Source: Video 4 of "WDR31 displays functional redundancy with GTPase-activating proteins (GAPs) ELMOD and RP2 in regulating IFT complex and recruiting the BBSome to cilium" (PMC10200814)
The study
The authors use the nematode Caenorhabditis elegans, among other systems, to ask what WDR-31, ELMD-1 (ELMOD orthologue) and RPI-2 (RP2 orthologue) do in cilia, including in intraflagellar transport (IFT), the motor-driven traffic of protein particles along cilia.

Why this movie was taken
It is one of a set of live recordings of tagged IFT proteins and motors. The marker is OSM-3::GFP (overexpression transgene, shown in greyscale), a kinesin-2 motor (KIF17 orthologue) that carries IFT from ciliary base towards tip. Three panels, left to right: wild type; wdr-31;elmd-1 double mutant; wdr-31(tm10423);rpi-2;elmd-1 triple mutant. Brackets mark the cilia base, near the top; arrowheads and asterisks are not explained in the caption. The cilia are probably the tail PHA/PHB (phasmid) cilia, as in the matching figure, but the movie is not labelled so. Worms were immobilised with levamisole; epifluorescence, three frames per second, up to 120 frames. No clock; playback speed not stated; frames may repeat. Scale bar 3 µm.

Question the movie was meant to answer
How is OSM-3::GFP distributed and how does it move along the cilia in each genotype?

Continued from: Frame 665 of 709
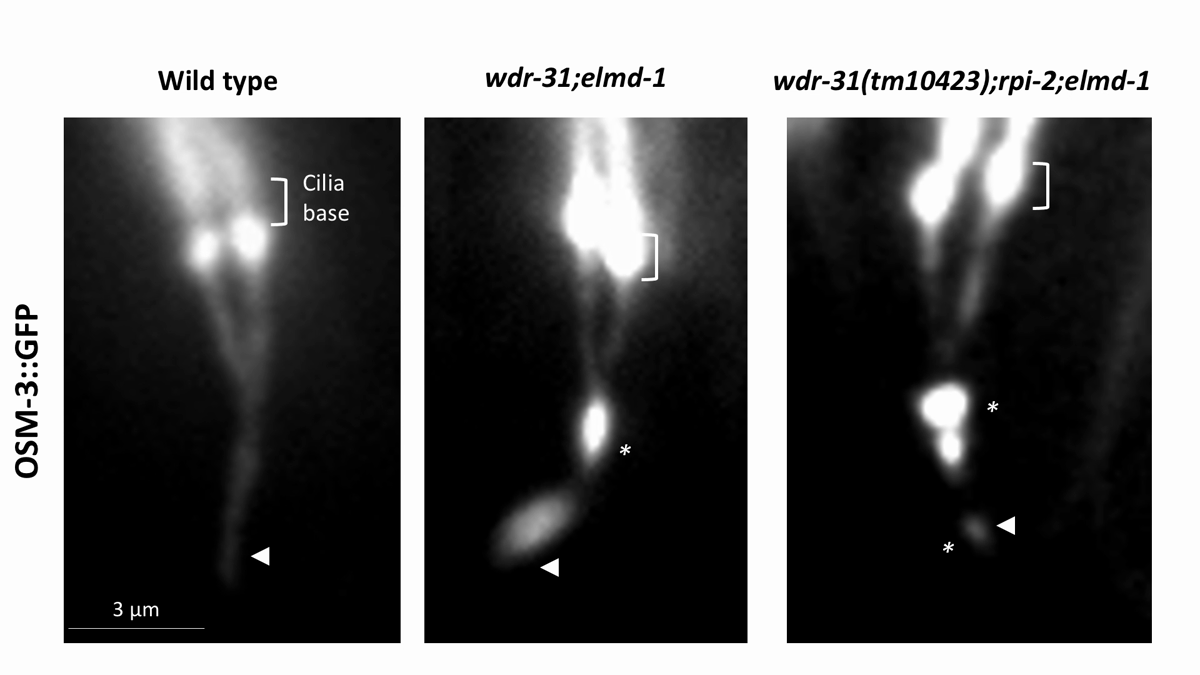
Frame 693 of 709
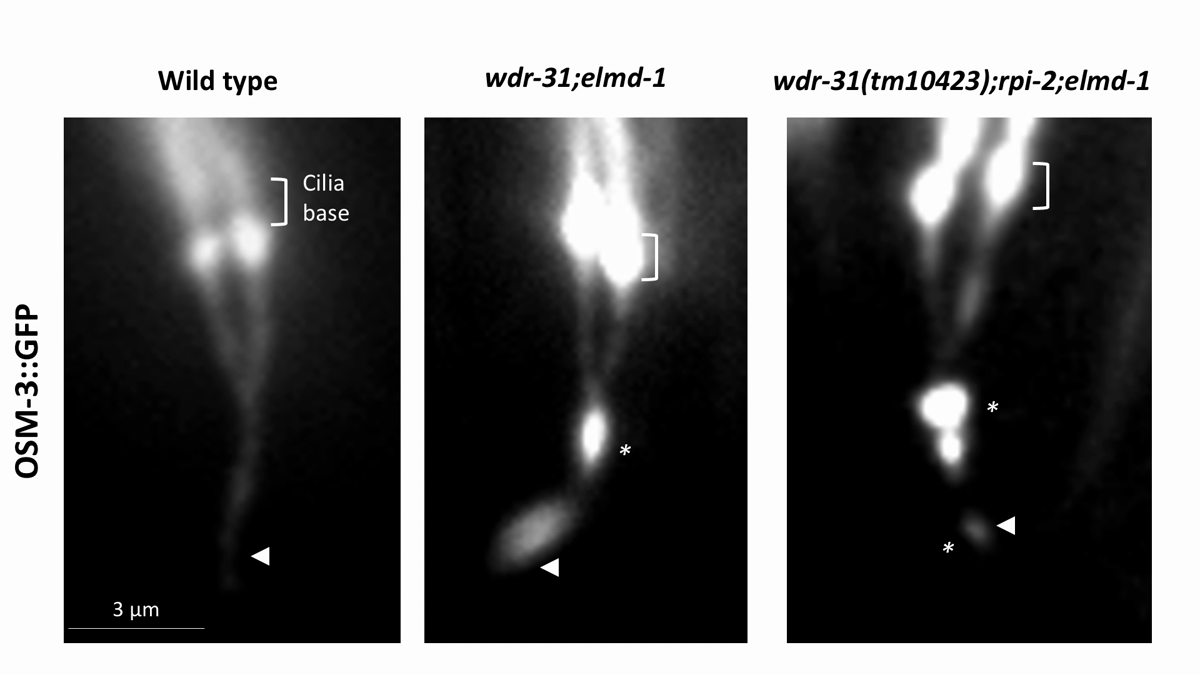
Wild-type cilia launch an OSM-3 train along the shared shaft. A motor-rich stretch leaves the region beyond the junction and advances about 2 µm in under 2 s, a little over 1 µm/s, and by the end it lies partway down the distal shaft, with only faint motor ahead of it. The bases dim and slip little, so bleaching and drift do not account for its progress. This replays the train that set out just before frame 317.

In the triple mutant, the motor stretch on one proximal cilium varies in length and is more compact at the end, but its brightest part does not advance toward the lobed clump, so dispersal or focus explains it as well as a train. The clump does not visibly grow. In the double mutant, a pulse passes down one proximal cilium to the clump at about 0.65 µm/s while clump and swelling drift distally with their bases. Motor arriving at a deposit that stays steady still fits retention with little entry, or balanced exchange.

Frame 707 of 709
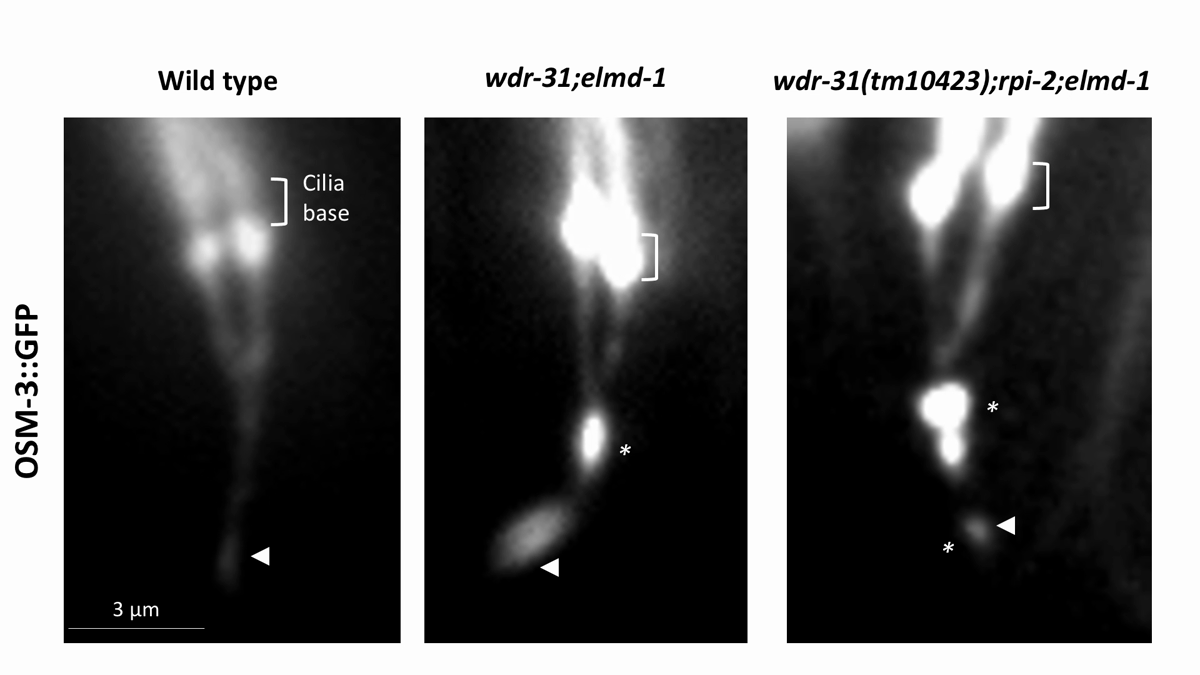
Wild-type cilia bring an OSM-3 train to their tip. The motor-rich stretch already partway along the distal shaft advances roughly 1.5 µm at about 0.9 µm/s and ends at the tip, leaving the shaft behind it fainter while the bases barely move. Meanwhile a compact patch gathers where the cilia meet, perhaps the next train. This is the replay of the delivery described at frame 391.

The triple mutant's bases, proximal cilia, tip spot and background brighten together within two movie frames, repeating the restart seen about 300 frames earlier. Its loop covers about 33 s, in which IFT could cross the cilium several times, yet the clump stays in place. Retention or balanced exchange fits, although saturation hides small changes. In the double mutant, a slower pulse, about 0.4 µm/s, moves along one proximal cilium while the deposits persist.

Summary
Wild-type sensory cilia, probably PHA/PHB, keep OSM-3 spread from base to tip, about 7 µm away, and move it outward in trains. Motor-rich stretches run along the proximal cilia, through the junction and on to the tip at about 0.7–1.3 µm/s (frames 89–167, 167–201, 309–351, 393–420). The tip concentration rises as some arrive and then fades. In worm cilia, kinesin-II imports trains and hands them over to OSM-3, and dynein-2 returns them (PMC5331336).

Both mutants instead hold a dense clump about 4–5 µm from the base and a distal deposit, a large swelling in the double mutant and a small spot in the triple. Motor pulses still travel down the double mutant's proximal cilia to its clump at about 0.4–0.65 µm/s, and one faint enrichment reaches the triple mutant's at about 0.5 µm/s. Neither clump clears or visibly grows.

Each recorded image is held for about three movie frames. The panels loop every 364, 115 and 303 movie frames: 40, 13 and 33 s of recording. Unison jumps (double mutant: 205, 319, 435, 549, 665; triple: 393, 695; wild type: 453) are restarts, not transport; whole-cilium drift and bleaching explain many other changes.

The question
Largely answered for distribution, partly for movement. Wild-type OSM-3 spans the shaft without a lasting deposit, whereas both mutants concentrate it in a mid-cilium clump and a distal deposit (frames 89, 317, 435, 549, 707). The clumps outlast the time IFT would need to cross the cilium.

Anterograde trains are clear in the wild type and up to the clump in the double mutant; in the triple mutant the evidence is one faint track. Mutant pulses look slower than wild-type trains in the same proximal region (about 1.0–1.3 µm/s), but there are few, from one animal per genotype, and tilt could shorten their paths. Returning motor is not resolved: retrograde trains reported at about 1.7 µm/s (PMC5331336) would cross over half a micrometre per image. Retention and balanced exchange both fit. Saturated bases and clumps and replayed footage limit the conclusions. Overexpression may enlarge the deposits, but the study's single-copy IFT-74 and OSM-6 recordings also show deposits in these mutants.

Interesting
1. Both clumps lie near the boundary used for phasmid cilia in other work, where the proximal region ends by about 3.5 µm and the distal begins at 4 µm (PMC5331336). Motor might stall at the handover to distal singlets, or fill a structural defect there. The position is clear; the cause is a guess. Marking doublets and singlets, with electron microscopy, would test it.

2. The double mutant ends in a broad, tilted swelling, the triple in a small spot separated from its clump by a dim gap. Losing RPI-2 might move the block proximally and starve the tip, but animal variation is equally possible. A membrane marker would show whether the swelling is a ciliary bulge; many animals, plus single mutants and rescue, would test RPI-2's part.

3. The mutants' proximal pulses move near the 0.5 µm/s given for kinesin-II in worm cilia (PMC7018031), so OSM-3 may ride there as cargo or slow in crowded traffic before joining a clump that keeps its size. Confidence is low. Faster imaging of many animals with kinesin-II marked, and bleaching an unsaturated clump in a single-copy strain, would separate slow delivery, trapping and balanced exchange.

